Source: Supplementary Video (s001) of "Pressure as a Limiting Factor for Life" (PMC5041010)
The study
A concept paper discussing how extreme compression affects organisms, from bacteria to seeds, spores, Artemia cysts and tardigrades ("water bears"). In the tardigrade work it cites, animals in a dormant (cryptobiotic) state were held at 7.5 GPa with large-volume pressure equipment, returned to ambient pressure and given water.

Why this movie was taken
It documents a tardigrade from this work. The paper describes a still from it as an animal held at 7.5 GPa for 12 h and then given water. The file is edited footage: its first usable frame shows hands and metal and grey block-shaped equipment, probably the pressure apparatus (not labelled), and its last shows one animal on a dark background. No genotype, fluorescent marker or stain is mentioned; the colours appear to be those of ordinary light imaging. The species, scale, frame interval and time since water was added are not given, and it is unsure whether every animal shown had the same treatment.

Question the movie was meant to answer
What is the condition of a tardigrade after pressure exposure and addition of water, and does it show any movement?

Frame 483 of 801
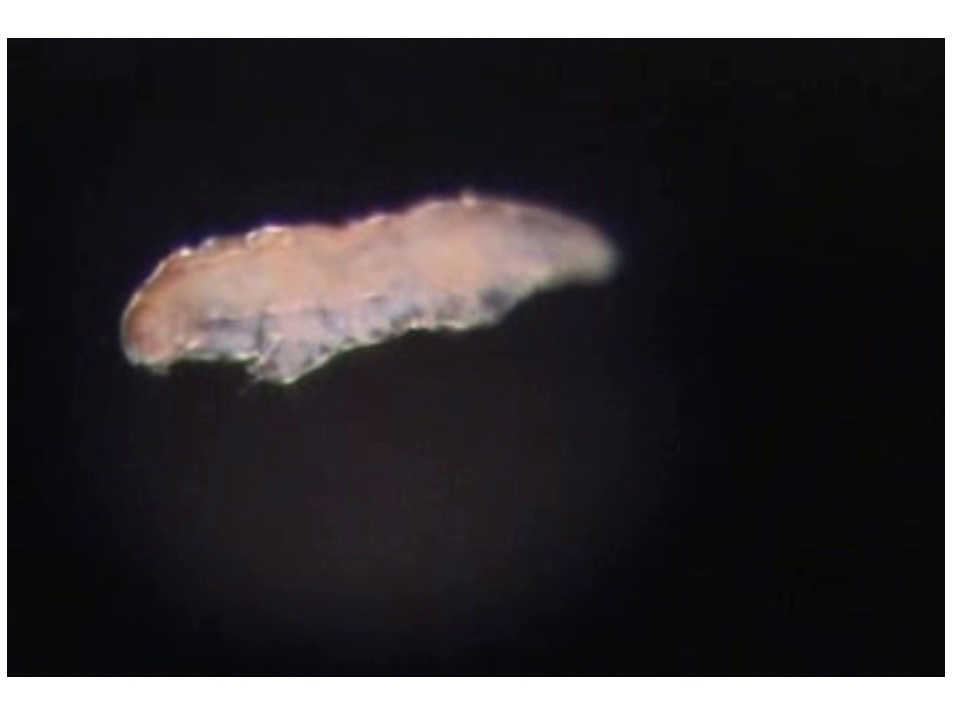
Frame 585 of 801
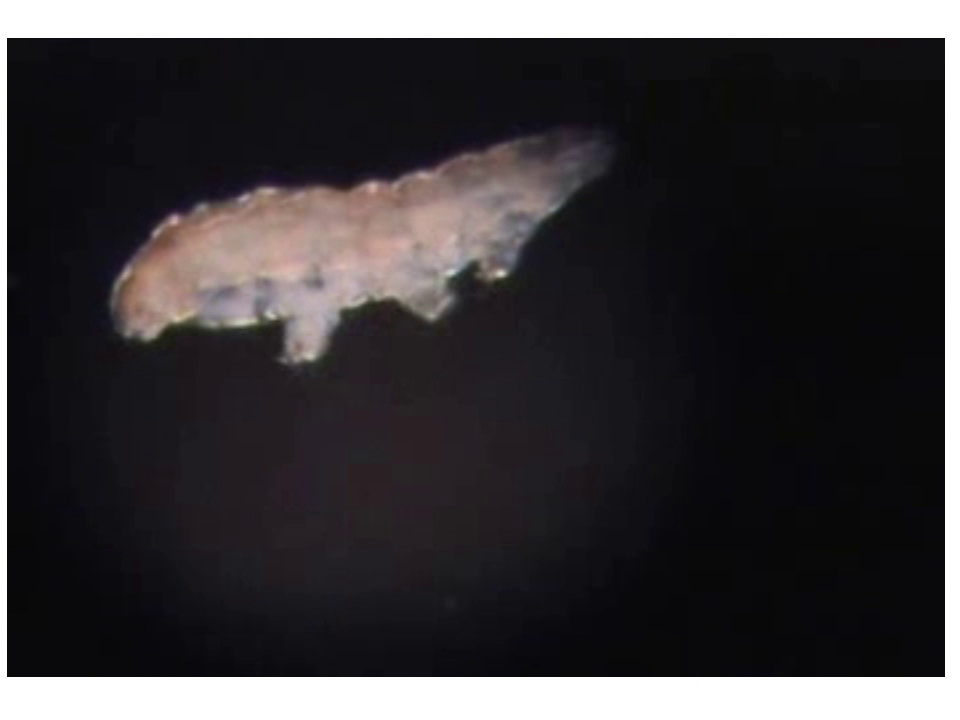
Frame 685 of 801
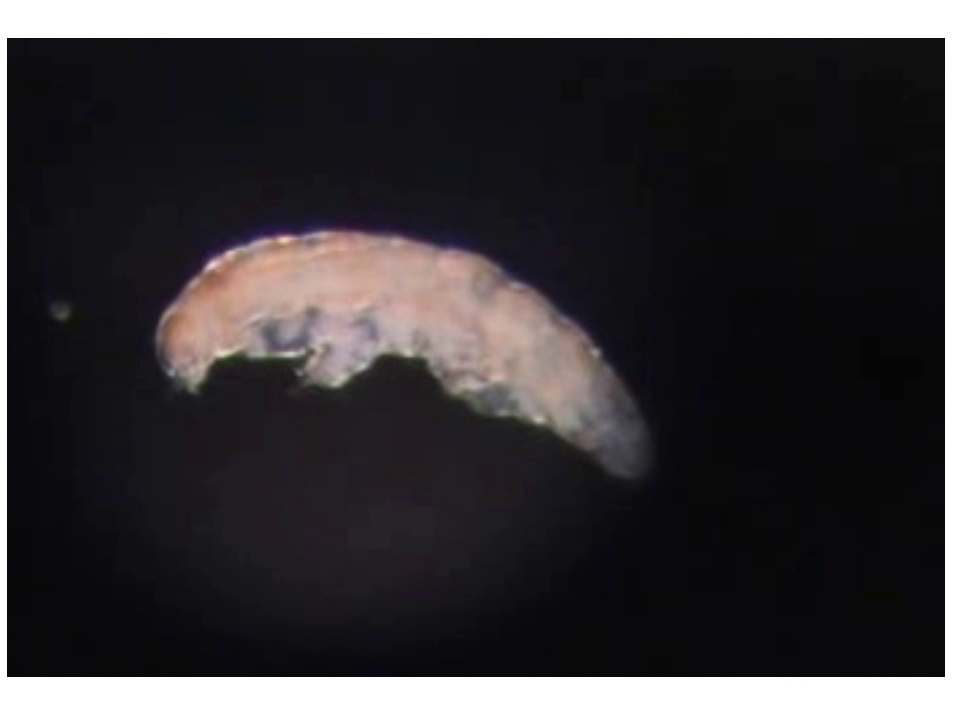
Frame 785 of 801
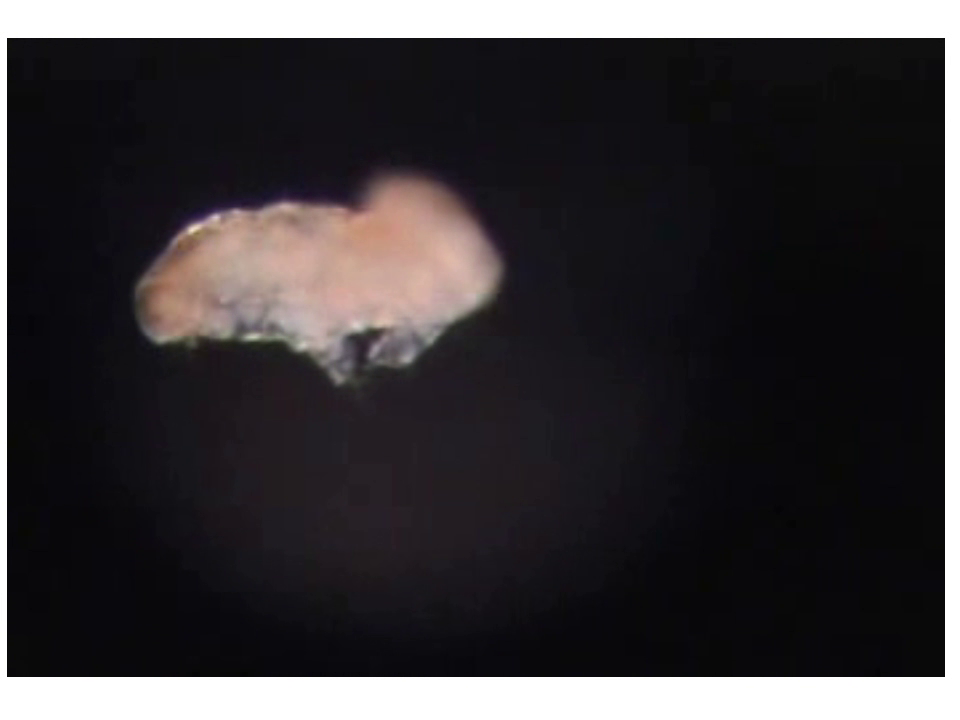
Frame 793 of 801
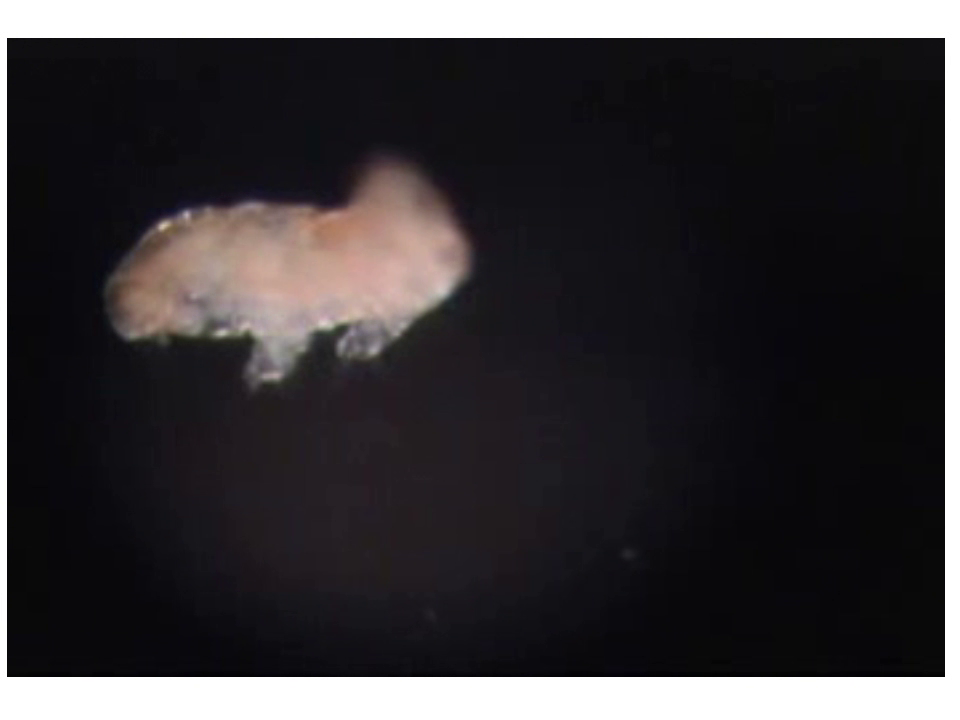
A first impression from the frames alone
The rear seems fixed to one spot on the substrate through hundreds of frames of stepping, curling and rearing. The frames show a speck behind the rear (sheets 544, 611, 634-770, and probably already 453) that keeps nearly the same offset from it. A second faint speck below the body has a similar offset in 566, 589 and probably 793. Both shift in view with the rear, so they are not sensor dust. If the second speck is the same one in 793, it restores the reference that the notes called lost at 785, and even the deep rearing did not shift the rear. Stroking legs should jostle a free animal by reaction forces. A steady rear therefore suggests that the hind legs grip, that the rear is stuck to residue, or that drag is high. In other work the fourth leg pair is used mainly for holding and turning, so anchoring by the hind claws while the front searches is a plausible inference. It would explain the lack of progress better than general weakness.

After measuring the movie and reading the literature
Revived tardigrade's rear stays put while front moves
In the film of one tardigrade, which the paper says was revived after extreme pressure, the rear end stays at nearly one spot while the front stretches, curls and strokes, and it stays there even when the hind leg we can see is tucked in; what holds it is not shown.

The first reader saw that the rear of a revived tardigrade seems fixed while the rest moves, and proposed that the hind claws grip. The first part holds. The second is not shown.

This is one animal in one shot. Where the nearest speck is fully in view, 103 of 168 decoded frames between 449 and 783, the rear stays within an 18 by 13 px box relative to it, although the speck itself travels up to 89 px across the view. The front point ranges over 163 by 233 px. A patch on the rear dorsum, without the leg, is steadier still and hardly turns. Specks seen together keep their spacing to several pixels, not perfectly. The pair seen at the end matches the pair seen near 590, and places the rear 10 to 15 px from its mean place in the last rearing: displaced, not freed.

A floating animal must recoil when its front extends or curls. I compared a free-floating model with a fixed rear in every usable window. The fixed rear predicts better in 5 of 7. In the other two the free model is closer, but it predicts little motion. A rear with 30 to 100 times the normal drag fits as well as a fixed one. So simple floating is unlikely, but a bond cannot be told from strong friction. The model is flat, and movement out of the plane exaggerates its predictions.

What holds the rear is open. The visible hind leg is tucked in during three episodes by eye, two of them with the speck in view, and the rear is not released. It does shift by about 9 px around one of these and then returns. This argues against continuous grip by that leg. It says nothing about the hidden partner leg, intermittent grip, residue or weight. I withdraw an earlier reading that the rear pivots by 8 degrees; the moving leg had biased that measurement.

The source paper's figures and text do not report this, and its "swimming activity" is not what the tested frames show. The nearest work I opened reports tardigrades losing grip on stiff agarose, and a grasping role for rear legs. What is new is only a measurement in one animal. Without an unpressed control, no link to pressure can be made. Its use is as a caution when judging vigour from this film.

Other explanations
1. Grip by hind claws. For: leg IV has a proposed grasping role (also), and the rear moves about 9 px around one withdrawal. Against: the visible leg tucks in during 3 episodes by eye, 2 with speck A in view, without release. This argues against continuous grip by the visible leg only. The hidden partner leg and intermittent grip are untested. The hind-leg tip range of 52 x 37 px is weak evidence, because the measure falls back on the body edge when the leg is in. About 35%.

2. High drag without a bond (weight, wall friction). Fits as well as a fixed rear at 30-100 times the drag of the front. Not separated; included in passive contact.

3. Free animal co-drifting with suspended specks. For: specks and rear move together; the free model is closer in 2 of 7 windows. Against: 5 of 7 windows, and centroid rms 22 against rear rms 6 px. About 10%.

4. Specks joined to the animal by film. Against: D, E, B and C lie about 300-560 px from the rear and hold spacing to several px as the body deforms. About 3%.

5. Sensor dust. Excluded: A shifts up to 89 px in view.

6. Pressure injury of the hind body. No control; cannot be judged.

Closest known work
Nearest: PMC11410187 (opened by keyword). Same: tardigrades on stiffer agarose often lost grip and could not walk, and rear legs may be mainly for grasping. Differs: unpressed H. exemplaris, tracked walking; no rear-held animal measured in the passages read. Left as new: only a measurement of a fixed rear in one filmed animal.

PMC6837179 (opened): anatomy of leg IV and its proposed grasping action.

PMC8427173 (opened) and PMC6836549 (opened): nothing on anchoring in the passages read.

Not opened: Nirody et al. 2021 and the pressure reports cited as refs 40 and 44.

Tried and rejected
Withdrawn after checking: an 8 deg turn of the rear during leg withdrawal. A dorsal patch without the leg turns only -3.6 to +0.6 deg. Withdrawn: the claim that the drag model alone excludes a free animal; all-window testing gives 5 of 7, and high rear drag fits equally. The first segmentation was spoiled by the white border; one midline script returned nothing. Speck A below x about 18-20 was dropped as clipped; B/C fixes at 597-605 are doubtful and kept only as adverse evidence. "Better than general weakness" cannot be tested without a control.

